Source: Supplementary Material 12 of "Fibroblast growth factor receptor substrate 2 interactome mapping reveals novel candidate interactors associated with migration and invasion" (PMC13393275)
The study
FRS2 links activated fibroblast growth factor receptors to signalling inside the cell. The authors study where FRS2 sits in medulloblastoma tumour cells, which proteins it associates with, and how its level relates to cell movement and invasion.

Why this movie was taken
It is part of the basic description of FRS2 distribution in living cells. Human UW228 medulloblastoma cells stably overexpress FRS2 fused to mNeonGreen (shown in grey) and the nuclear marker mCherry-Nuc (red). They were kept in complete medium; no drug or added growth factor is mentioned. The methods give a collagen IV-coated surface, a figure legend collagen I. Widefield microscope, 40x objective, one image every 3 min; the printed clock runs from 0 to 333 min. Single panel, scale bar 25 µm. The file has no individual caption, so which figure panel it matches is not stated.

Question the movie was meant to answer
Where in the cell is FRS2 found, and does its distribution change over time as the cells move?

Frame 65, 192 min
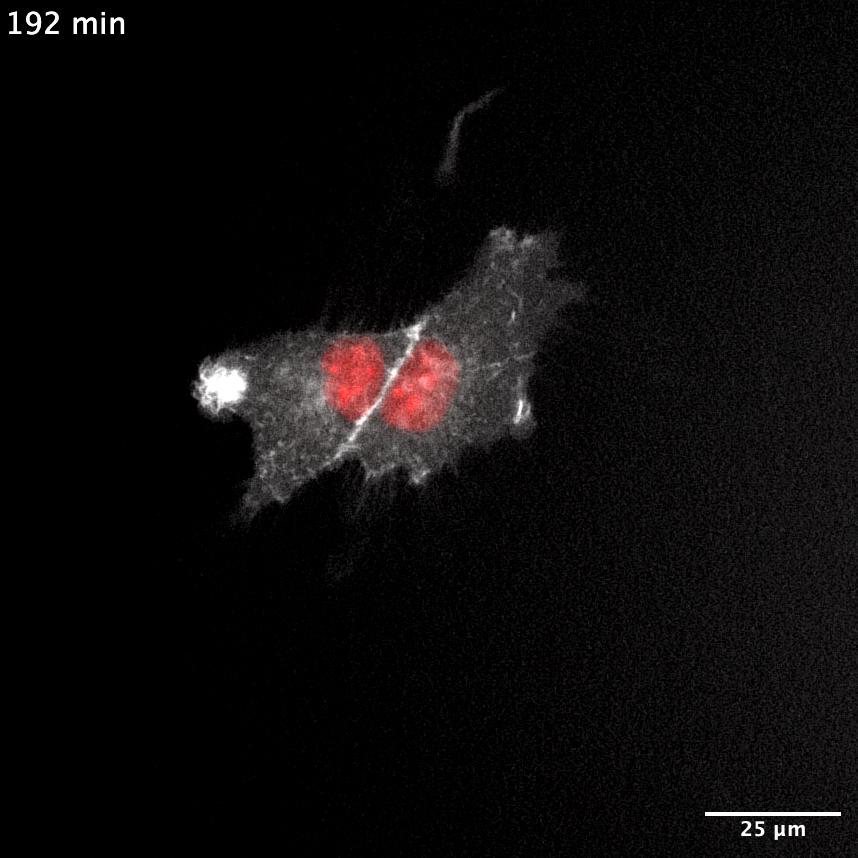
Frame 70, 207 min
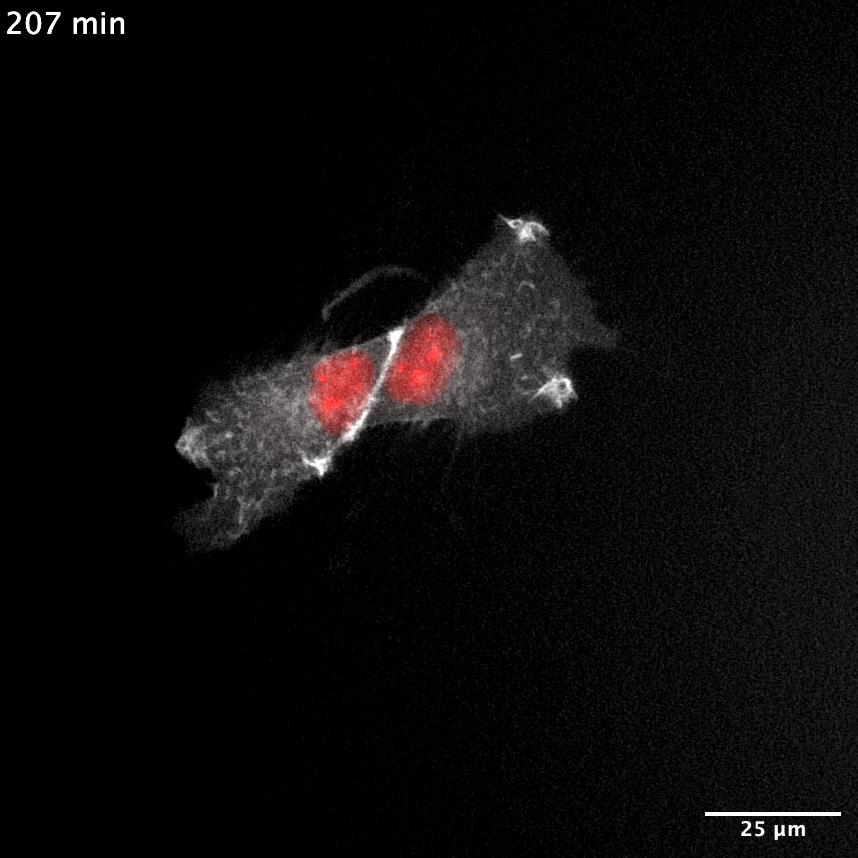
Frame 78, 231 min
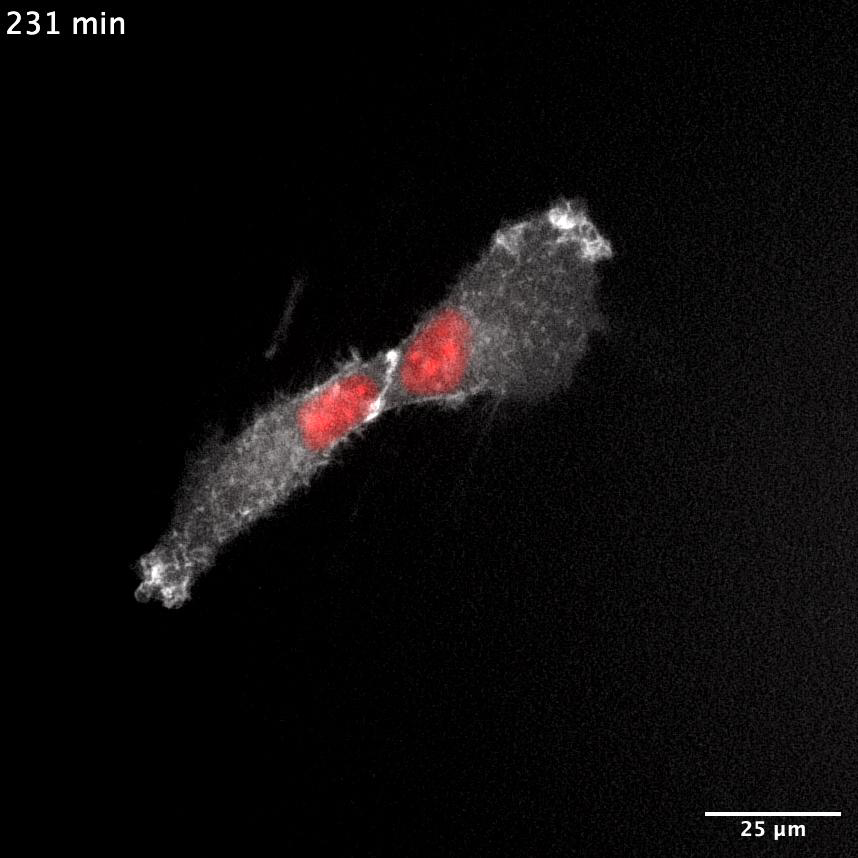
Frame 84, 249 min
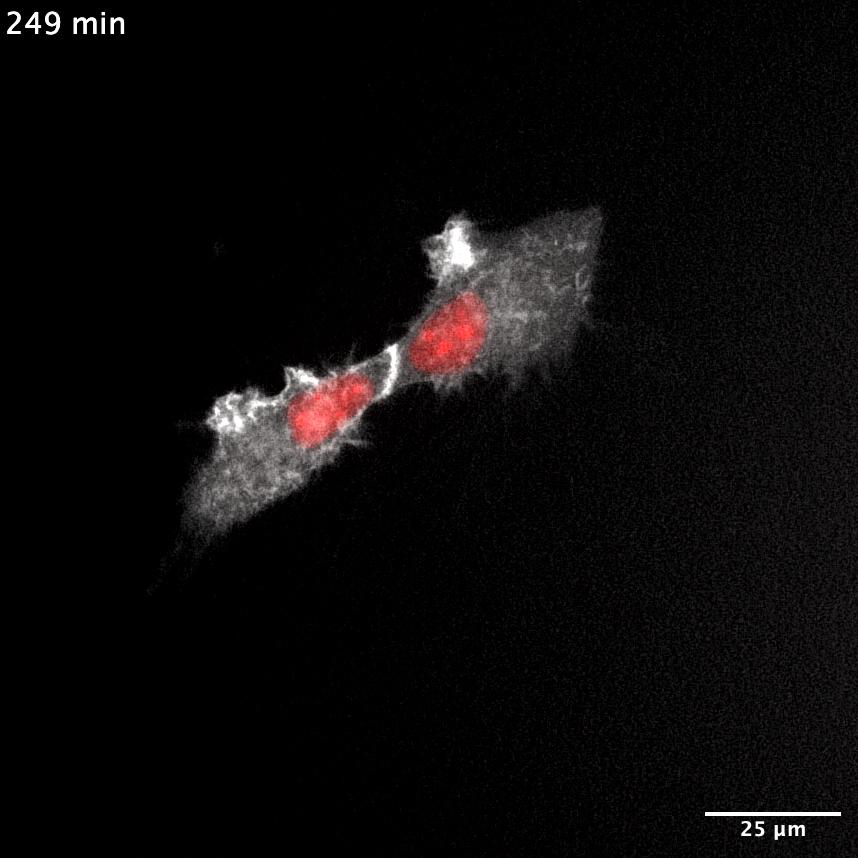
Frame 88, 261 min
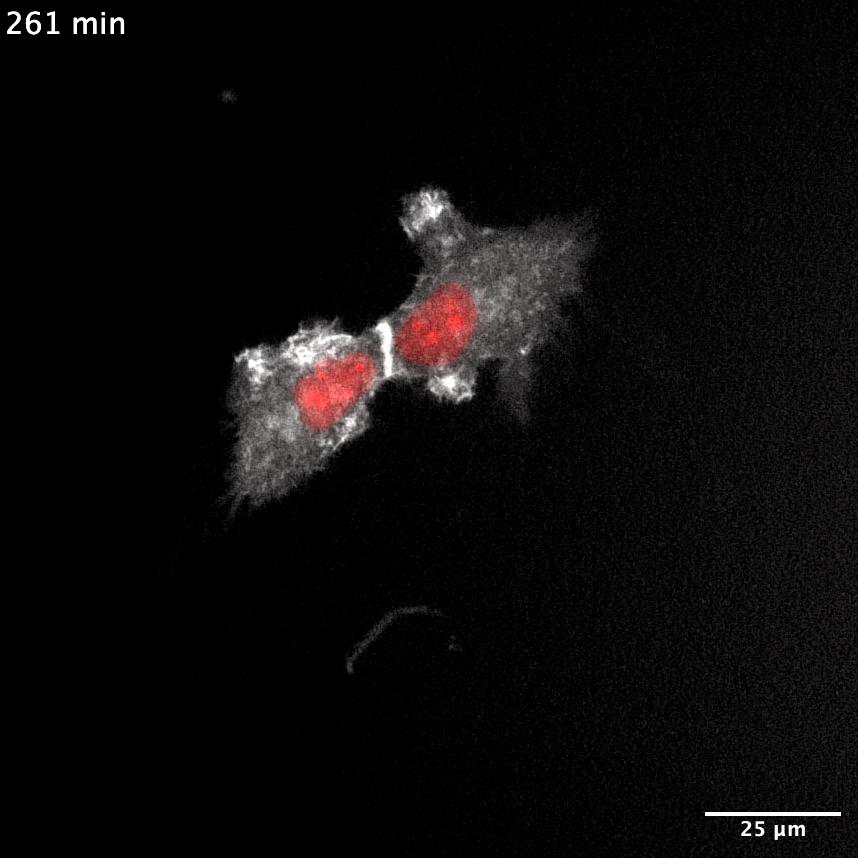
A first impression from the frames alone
The junction swings from strongly oblique to almost square across the pair's pulling axis. Seen, with rough angles read from the contact sheets: from about 105 to 207 min the FRS2 line keeps nearly the same orientation. From about 231 to 333 min it turns by roughly 60-70 degrees, while the nucleus-to-nucleus axis changes by only about 10-15 degrees. The junction meets that axis at about 40 degrees at 231 min and close to 90 degrees at 333 min, passing through intermediate angles at 261 and 294 min. The notes follow its length but not its angle. Inference: an oblique contact under opposed pulling carries shear as well as tension, and turning square to the pull would remove the shear. This could explain why stretch shortens the line before 249 min but not at 309-333 min: the first pull acts on an oblique contact that can slide and peel from its ends, the later one on a perpendicular contact. If so, 'reinforcement under load' is not needed.

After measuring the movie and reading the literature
Contact between two cells pivots, cause unknown
In one pair of touching tumour cells the bright contact line really does swing from slanted to square, but over half of the swing came while the cells moved back together, and a square contact shortened under stretch as fast as a slanted one.

Two medulloblastoma cells meet, form a bright FRS2 line between them, then part and come together repeatedly. The first reader saw this line swing and proposed that pulling turns it square, removing shear and so stopping it from shortening.

The swing is real, in this one pair. The line holds 60.6 ± 3.6 deg from 105 to 207 min, then turns from 70 deg at 231 min to 130 deg at 333 min while the line joining the nuclei moves 13 deg. The two meet at 41 deg and end at 89 deg. Hand and automatic angles agree to about 4 deg.

The explanation of shortening fails. The second separation begins at about 285 min, not 309. From then to 315 min the contact, already near square (mean 83 deg), shrinks by 0.31 um/min, against 0.33 um/min for the oblique contact at 207-249 min. Being square gave no protection (1 pair, 2 pulls). Obliquity predicts shortening about as well as pair length; neck narrowing predicts it best. Growth of the line at 309-333 min is not explained by angle or neck, so reinforcement stays open.

The cause of the turn is unknown. In the main movie 35 of the 60 deg falls at 249-285 min, while the nuclei approach from 26.4 to 15.8 um. Yet over all steps from 195 min the turning is equal in approaching and separating steps (35 and 36 deg, in 7 and 16 steps), and 14 deg accompanies the last pull. I expected protrusions beside the contact (seen) to drive it, but outline gain there does not predict the turn. No force, actin or myosin was imaged.

The obliquity had a history the note left out: the nuclei swung about 94 deg past a still contact between 159 and 207 min, taking it through square at about 186 min.

All three isolated doublets pivot, without a common rule. Movie 10 leans over at constant separation, then squares up while its nuclei separate, which favours the reader's idea that pulling turns the contact. Movie 13, fresh from division, ends about 45 deg to its nuclear axis and is more oblique when further apart.

I commit, at about 50%, to a contact carried by the changing neck of two mobile cells, with pulling as the main driver at 25%. The paper shows the contact as a still in Fig. 2J,c and reports no angle. Rotating interfaces are known in fly epithelium (PMC11756375). A modest finding.

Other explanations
A. First reader's model, in two parts.
A1, obliquity explains why the first pull shortens the line and the second does not: about 5%. The square contact at 285-315 min (mean 83 deg) shortens 19.4 to 10.6 um at 0.31 um/min; the oblique one at 207-249 min (mean 43 deg) at 0.33 um/min (1 pair, 2 pulls). The contrast comes from starting the second pull at 309 min. Shortening rate tracks obliquity (rho -0.46) about as well as separation (+0.44) and less well than separation rate (-0.53) or neck change (+0.69) (from 195 min). For: over 303-333 min length is flat while separation rises.
A2, pulling turns the contact square: about 25%. For: movie 10 goes from 45 to 88 deg (frames 9-25) as separation goes 18 to 25 um, and its obliquity is lower when nuclei are further apart (rho -0.55, p 0.02); main movie turns 10 and 14 deg in two separating windows. Against: main movie 35 deg during approach; obliquity falls by 39 deg in approaching steps and rises by 14 deg in separating ones (the rise includes the early nuclear swing); movie 13 becomes more oblique with separation (rho +0.80, p 0.006); no step-to-step link in movies 10 or 13 (rho 0.01, 0.08). So 1 of 3 pairs favours it, 1 opposes, 1 is mixed.
B. Active line-tension minimisation (shortest path across the neck is square): about 15%. For: 2 of 3 pairs end near square; a curved line straightens. Against: the line doubles in length (9.4 to 19.4 um) while turning square; movie 13 ends at 45 deg to the nuclear axis.
C. Artefact or a new second contact replacing the old: about 5%. Against: line continuous in every frame looked at; turn far above the 4 deg error.
Reinforcement under load is neither shown nor excluded.

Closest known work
Nearest opened: PMC11756375 (first 12,000 characters). Drosophila germband interfaces rotate systematically toward vertical and switch from elongating to contracting, more slowly when contractile machinery is disrupted. Same: a cell contact turns. Differs: epithelial sheet, tissue axis, thousands of interfaces. Left as new: pivoting in freely crawling tumour-cell pairs (3 of 3 doublets), without a common rule.
PMC6258672 (passages): tension raises and shear lowers E-cadherin at junctions. Same: the shear/tension idea. Differs: density, not angle.
PMC10511242 (passages): MDCK doublets on H patterns; force passes best perpendicular to the polarisation axis. Differs: fixed pattern, no swing reported in the passages read. It cites Liu et al. 2010 PNAS on tugging force and junction size (title only).
PMC6481720 (not opened, abstract opening): flow on suspended doublets recruits junction proteins to the stretched side.
No paper found on contact pivoting in a migrating tumour-cell pair; 8 searches of open titles and abstracts only.

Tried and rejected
Protrusion as the cause of the turn: tested by outline gain in four quadrants beside the contact, null at three radii; no positive control was run for this measure, so it weakens the idea without ruling it out. Automatic length tracing rejected: ran along bright cell edges or stopped early (whose overlay crashed after its table). Hand ends used instead, about 2-3 px each. Neck width invalid before about 195 min. In movie 13 the automatic line failed while nuclei overlapped (frames 38-42); in movie 10 frame 21 was excluded and frame 19 left out of the test. P values are descriptive: serial frames, one pair per movie.

